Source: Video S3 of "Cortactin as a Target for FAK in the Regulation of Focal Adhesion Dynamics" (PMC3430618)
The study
The authors use FAK-null mouse embryo fibroblasts stably re-expressing GFP-tagged FAK, normal or mutant, and ask how FAK and proteins that bind it, including cortactin and p130Cas, relate to the behaviour of focal adhesions (integrin-associated sites of attachment to the matrix) and to cell movement.

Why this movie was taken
It is the scrambled (non-targeting) siRNA control for a set of knockdown movies. Cells expressing wild-type GFP-FAK were transfected with control siRNA together with a fluorescent transfection marker (siGLO, not shown). After 48 h they were plated sparsely on fibronectin-coated glass, serum starved, then given growth medium with EGF (50 ng/ml). Green is GFP-FAK, used as a marker of focal adhesions. Single panel, spinning-disc confocal, 60X objective, one image every 2 min for 1 h. No clock or scale bar is seen in the first and last frames.

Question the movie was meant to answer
In control cells, how does GFP-FAK at focal adhesions behave over time, and how long do individual adhesions last?

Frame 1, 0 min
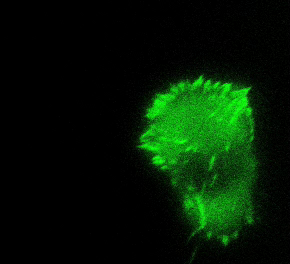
This fibroblast grips fibronectin through integrins, whose cytoplasmic tails assemble talin, paxillin, FAK and other proteins into focal adhesions that couple the matrix to contractile actin bundles. In migrating fibroblasts, small adhesions form beneath the advancing lamellipodium, then either disassemble or enlarge under myosin tension, while those at the rear must release. FAK, with Src and partners such as p130Cas and cortactin, is known to promote that turnover, and EGF stimulates both protrusion and adhesion remodelling. GFP-FAK reports FAK recruitment, so its loss from a site need not mean the whole adhesion has gone. This control sets the normal adhesion lifetime against which the knockdowns are judged.

The cell already looks polarised: its broad end carries a dense rim of wedge-shaped adhesions, mostly pointing outward as expected if actin bundles pull them toward the cell centre. Larger, merged plaques at the corners are probably older or more heavily loaded. The haze between them is cytosolic FAK, and the dim region behind is probably where the nucleus excludes it. A few streaks lie under the body, and the narrower end has sparse adhesions and thin trailing strands, probably retraction fibres. The broad end is therefore the likely front, though one frame cannot show movement or adhesion age.

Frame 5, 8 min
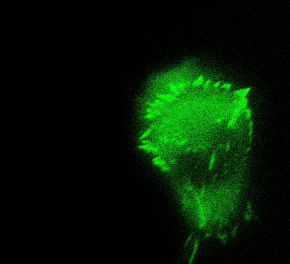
The cell is now protruding at its broad end, which supports the earlier guess that this is the front. After a brief, faint bulge at 2 min, a lobe pushes out past one flank of the adhesion rim, mostly between 4 and 6 min. Actin polymerisation, probably driven through Rac and Arp2/3 downstream of EGF, would produce such a sheet. It carries only diffuse GFP-FAK and no distinct adhesions, and its soft edge suggests that it is partly lifted off the glass, as a ruffle would be.

The rim adhesions stay where they were while membrane passes over them, as expected of anchors fixed to fibronectin; most therefore keep FAK for at least 8 min. Turnover is clearer elsewhere: several streaks under the body fade, and the small rear adhesions dim as the rear margin draws in slightly, suggesting release. One trailing strand instead brightens, so it may be a stretched rear adhesion still recruiting FAK rather than a simple retraction fibre.

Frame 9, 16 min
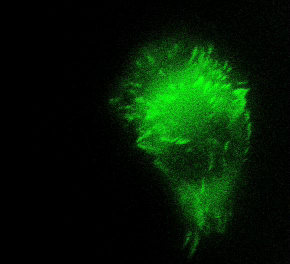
The cell is now anchoring its protrusion, turning a loose sheet into an adherent new front. The lobe spreads around the broad end and its diffuse GFP-FAK thins. Faint spots appear in it by 10 min and sharpen by 16 min into many small, mostly radial streaks, well ahead of the old rim. Integrins in the sheet have probably engaged fibronectin, and retrograde actin flow and myosin tension then align and elongate the nascent adhesions as they recruit FAK.

The old rim has become an inner row, and its fate varies. Several wedges and the large corner plaque hold FAK for at least 16 min, whereas the plaque at the rear end of the rim, on the lobe's own side, largely loses it between 12 and 16 min. Wedges nearest the lobe merge into bright haze, so their lifetimes are unclear. A streak beneath the body strengthens by 12 min, so FAK recruitment is not confined to the edge. At the rear, the small lateral adhesions disappear, the margin narrows and the trailing strand shortens, consistent with continuing release.

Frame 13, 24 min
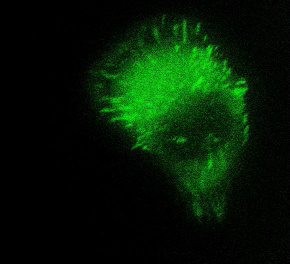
The cell is now completing a step of migration: its front advances and gains fresh anchors, the body follows and the tail lets go. A second generation of adhesions forms ahead of the first, starting as a faint streak at the leading margin at 18 min, with several radial ones by 20-22 min that strengthen by 24 min. The first small spots in the lobe now part ways. Some lose FAK only about 4-14 min after they appeared, whereas others in the same sheet stay put and keep it, and several along the lobe's flank and at the old front elongate or brighten. Survival therefore differs between close neighbours, probably because only some become coupled to loaded actin bundles.

Several wedges and the corner plaque away from the lobe still hold FAK after 24 min, although the plaque has shrunk. The streak beneath the body shortens to a remnant. Diffuse FAK and the dim, probably nuclear, zone shift forward, suggesting that actomyosin is drawing the body up. The trailing strands shorten and are gone by 22 min, leaving a blunter, two-pronged rear, as expected when rear adhesions yield to contraction.

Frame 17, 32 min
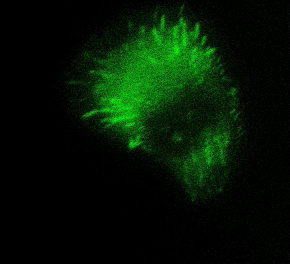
The cell is now maturing its new front while dismantling the old rim, so its grip shifts toward the lobe. The second-generation radial adhesions seen at 22 min persist, thicken and elongate inward, holding FAK for at least 10 min, probably because actomyosin now loads them. Thin streaks appear still farther out by 30-32 min as the front advances, and on the lobe's flank a new adhesion grows from 26-28 min, in line with the outer end of an older one until the two almost touch.

On the opposite flank the corner plaque, fixed until 24 min, is carried inward with the margin as it shrinks, so it probably slides as its hold weakens. The most prominent wedge of the original rim, now beneath the body beside the nuclear zone, fades from 28 to 32 min after keeping FAK at one site for about 30 min. The whole image also dims at 30 min, but the front adhesions keep their contrast, so these losses are local.

The rear prongs are drawn in steadily through the interval, and one has faded by 32 min. Streaks just ahead of them brighten to a peak at 28 min, perhaps taking up load as the tail retracts. At the corner behind the lobe, where wedges of the old rim stood, small adhesions condense into a bright plaque by 28 min.

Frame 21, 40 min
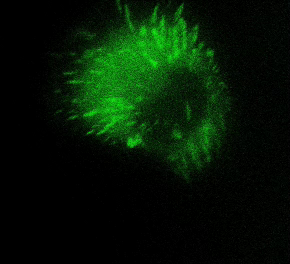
The cell keeps advancing by adding adhesions over a widening arc. Ahead of the second-generation row, the thin streaks seen at 30-32 min thicken without sliding, so they are probably maturing under load. Farther round the leading edge, a faint streak at 34-36 min becomes a long adhesion by 40 min, although the image edge now cuts off the outermost front. Small new ones line the lobe's flank. Of the two end-to-end adhesions there, the older inner one loses FAK after about 20 min while the younger outer one stays bright and fixed, so loss follows age. Several second-generation adhesions still hold FAK, giving lifetimes of at least 18-20 min.

FAK recruitment is not confined to the edge: a streak within the dim, probably nuclear, zone strengthens from 32 to 38 min. One of the first spots laid down in the lobe, in place since 14 min and now beneath the body, also elongates inward and brightens at 38-40 min. An old adhesion can therefore regain FAK, perhaps under renewed tension. The condensed plaque persists.

On the opposite flank, the last of the old corner plaque is lost by about 36 min and the small adhesions mostly fade as that margin draws in. The tail shortens and its streaks weaken, while the dim zone moves forward, consistent with contraction pulling the body after the front.

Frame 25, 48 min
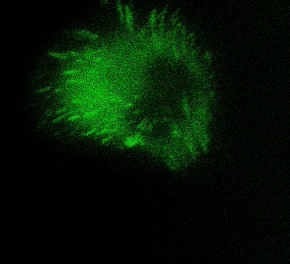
The cell is now shifting its protrusive grip round the leading arc, away from the part of the front nearest the nuclear zone. On the advancing side, a streak first faint at 40-42 min is a long adhesion by 46-48 min, and thin ones appear still farther out by 44-46 min. Several adhesions behind them stay fixed as the edge passes. The long adhesion seen at 40 min thickens and its neighbour strengthens.

The thick second-generation adhesions near the nuclear zone lose most of their FAK between 42 and 48 min, after about 24-30 min. The thinner streaks that remain outside them are the younger row added from 30-32 min, so the older generation goes first. The first-generation spot that brightened at 38-40 min fades by 46 min, having held FAK for about 30 min, and another on the retreating side dims sharply by 48 min after some 34 min. The condensed plaque persists. Diffuse FAK also thins over the fading row, so focus or cell thickness may contribute.

The opposite flank draws in and the dim zone moves forward, consistent with continued contraction, but the tail tip, after retracting steadily, almost stops from 44 min. The streak within that zone lengthens and now lies at its rear border, probably because the nucleus has moved past a nearly fixed adhesion.

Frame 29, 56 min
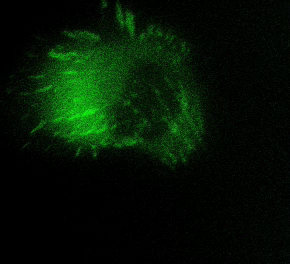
The cell now keeps its front where the lobe is extending and gives up the part nearest the nuclear zone, so it is turning as well as advancing. Thin radial streaks appear ahead of the older ones by 54-56 min, and two short adhesions perpendicular to the lobe's flank appear at 50-52 min and strengthen, suggesting local outward protrusion there. Beneath the lobe, two lines of separate adhesions lengthen toward each other from 52 min until they nearly abut, probably because each line lies along shared actin bundles; gaps still mark the individual adhesions.

On the retreating side, the remaining radial streaks shorten to a row of spots that shifts inward with the margin, so their outer ends are lost or slide. The adjacent thick pair stays bright but also begins to move from about 52 min: both ends shift inward, by up to a quarter of an adhesion's length by 56 min, which favours sliding under tension over simple loss from one end. The condensed plaque dims and flattens from 52 min, after holding strong FAK for roughly 24 min.

The flank on the retreating side and the nuclear zone keep moving forward, while the tail tip moves little. Thin streaks emerge within that zone by 54-56 min, perhaps newly recruiting FAK, though less overlying haze could also reveal them.

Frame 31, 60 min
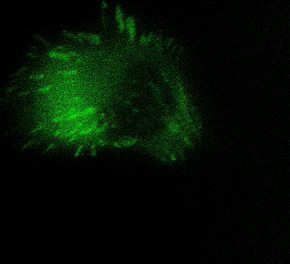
The cell ends the hour still migrating toward the lobe and still rebuilding its grip. Several thin, faint streaks line the leading arc by 60 min, now close to the image edge, while those along the lobe's flank mostly strengthen in place. The two perpendicular ones have held FAK for at least 8 min; one brightens further and the other holds roughly steady. These new adhesions are probably maturing under load. The adhesions forming the two lines beneath the lobe stay where they were and remain separate units, with no clear loss of FAK.

On the retreating side, most of the row of spots fades as the margin draws in. The thick pair continues to slide inward, both ends moving together, and remains bright. The condensed plaque weakens further. The remnant of the streak beneath the body can still be seen, close to where it formed. The whole image, background included, dims abruptly at 60 min, so the fainter streaks in the nuclear zone in that frame do not by themselves show FAK loss.

Control adhesions therefore vary widely: many small ones lose FAK within about 10-14 min, some first- and second-generation ones keep it for 24-34 min, and a few sites hold it longer.

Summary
This fibroblast migrates by repeatedly building integrin adhesions at its front while releasing those behind, and GFP-FAK reports FAK recruitment to them. At 0 min a rim of wedge-shaped adhesions marks the broad end. A lobe pushes past this rim by 6 min, probably by actin polymerisation, and gains small radial adhesions by 10-16 min. A second generation forms ahead of them at 18-24 min, then thickens and elongates, probably under myosin tension, and a third from 30 min, while the old rim loses FAK piece by piece.

The trailing strands disappear by 22 min, the rear retracts steadily until about 44 min and then almost stops, and the dim, probably nuclear, zone moves forward, consistent with contraction pulling the body. The cell also turns by roughly 70 degrees over the hour, most clearly from 42 min: new adhesions keep forming around the lobe, while those on the side nearest the nuclear zone dwindle or slide inward. Front assembly and release elsewhere continue together for the hour, although neither actin nor force was imaged.

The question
The movie answers this partly. GFP-FAK enters small peripheral adhesions, accumulates as some mature, and leaves others, often while they stay fixed. Some first-generation lobe spots lose it in about 4-14 min, but several neighbours keep it for about 30-34 min (12-48 min). Second-generation adhesions form and fade within the movie, lasting about 24-30 min (18-48 min). The condensed plaque is strong for about 24 min (28-52 min), and one original wedge lasts about 30 min. A rough count of 60-100 adhesions that both gain and lose FAK within the hour gives a median near 12 min, the middle half lasting 8-18 min. Such a skew toward short lives fits fibroblasts elsewhere, where most paxillin-marked adhesions last under ten minutes but many last longer (PMC3136503).

That count leaves out flickers under 6 min and adhesions already present at the start or surviving the end, and it breaks at merges, so it is biased short. The image dims as a whole at 30-34 and 60 min, and its edge cuts off part of the front from about 36 min. One cell cannot define a control distribution or show a knockdown effect.

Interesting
First, neighbouring spots born in the same sheet can differ several-fold in lifetime, and one that lasts about 30 min brightens again at 38-40 min before fading. Coupling to a loaded actin bundle may decide survival. The difference is clear, the cause a guess; two-colour TIRF of FAK with actin or myosin would test it.

Second, the thick pair on the retreating side stays bright as surrounding adhesions fade, then slides inward from about 52 min, both ends moving together. It may resist local retraction and slip under load. The movement is clear, but loss at one end with gain at the other could mimic it. Traction microscopy with photoactivated paxillin could separate these.

Third, small adhesions at a corner of the old rim condense into a plaque by 28 min, which lasts while the cell turns and dims from 52 min. It could act as a pivot. This is a guess from one cell; laser ablation of the plaque, compared with ablation elsewhere, would test whether turning changes.

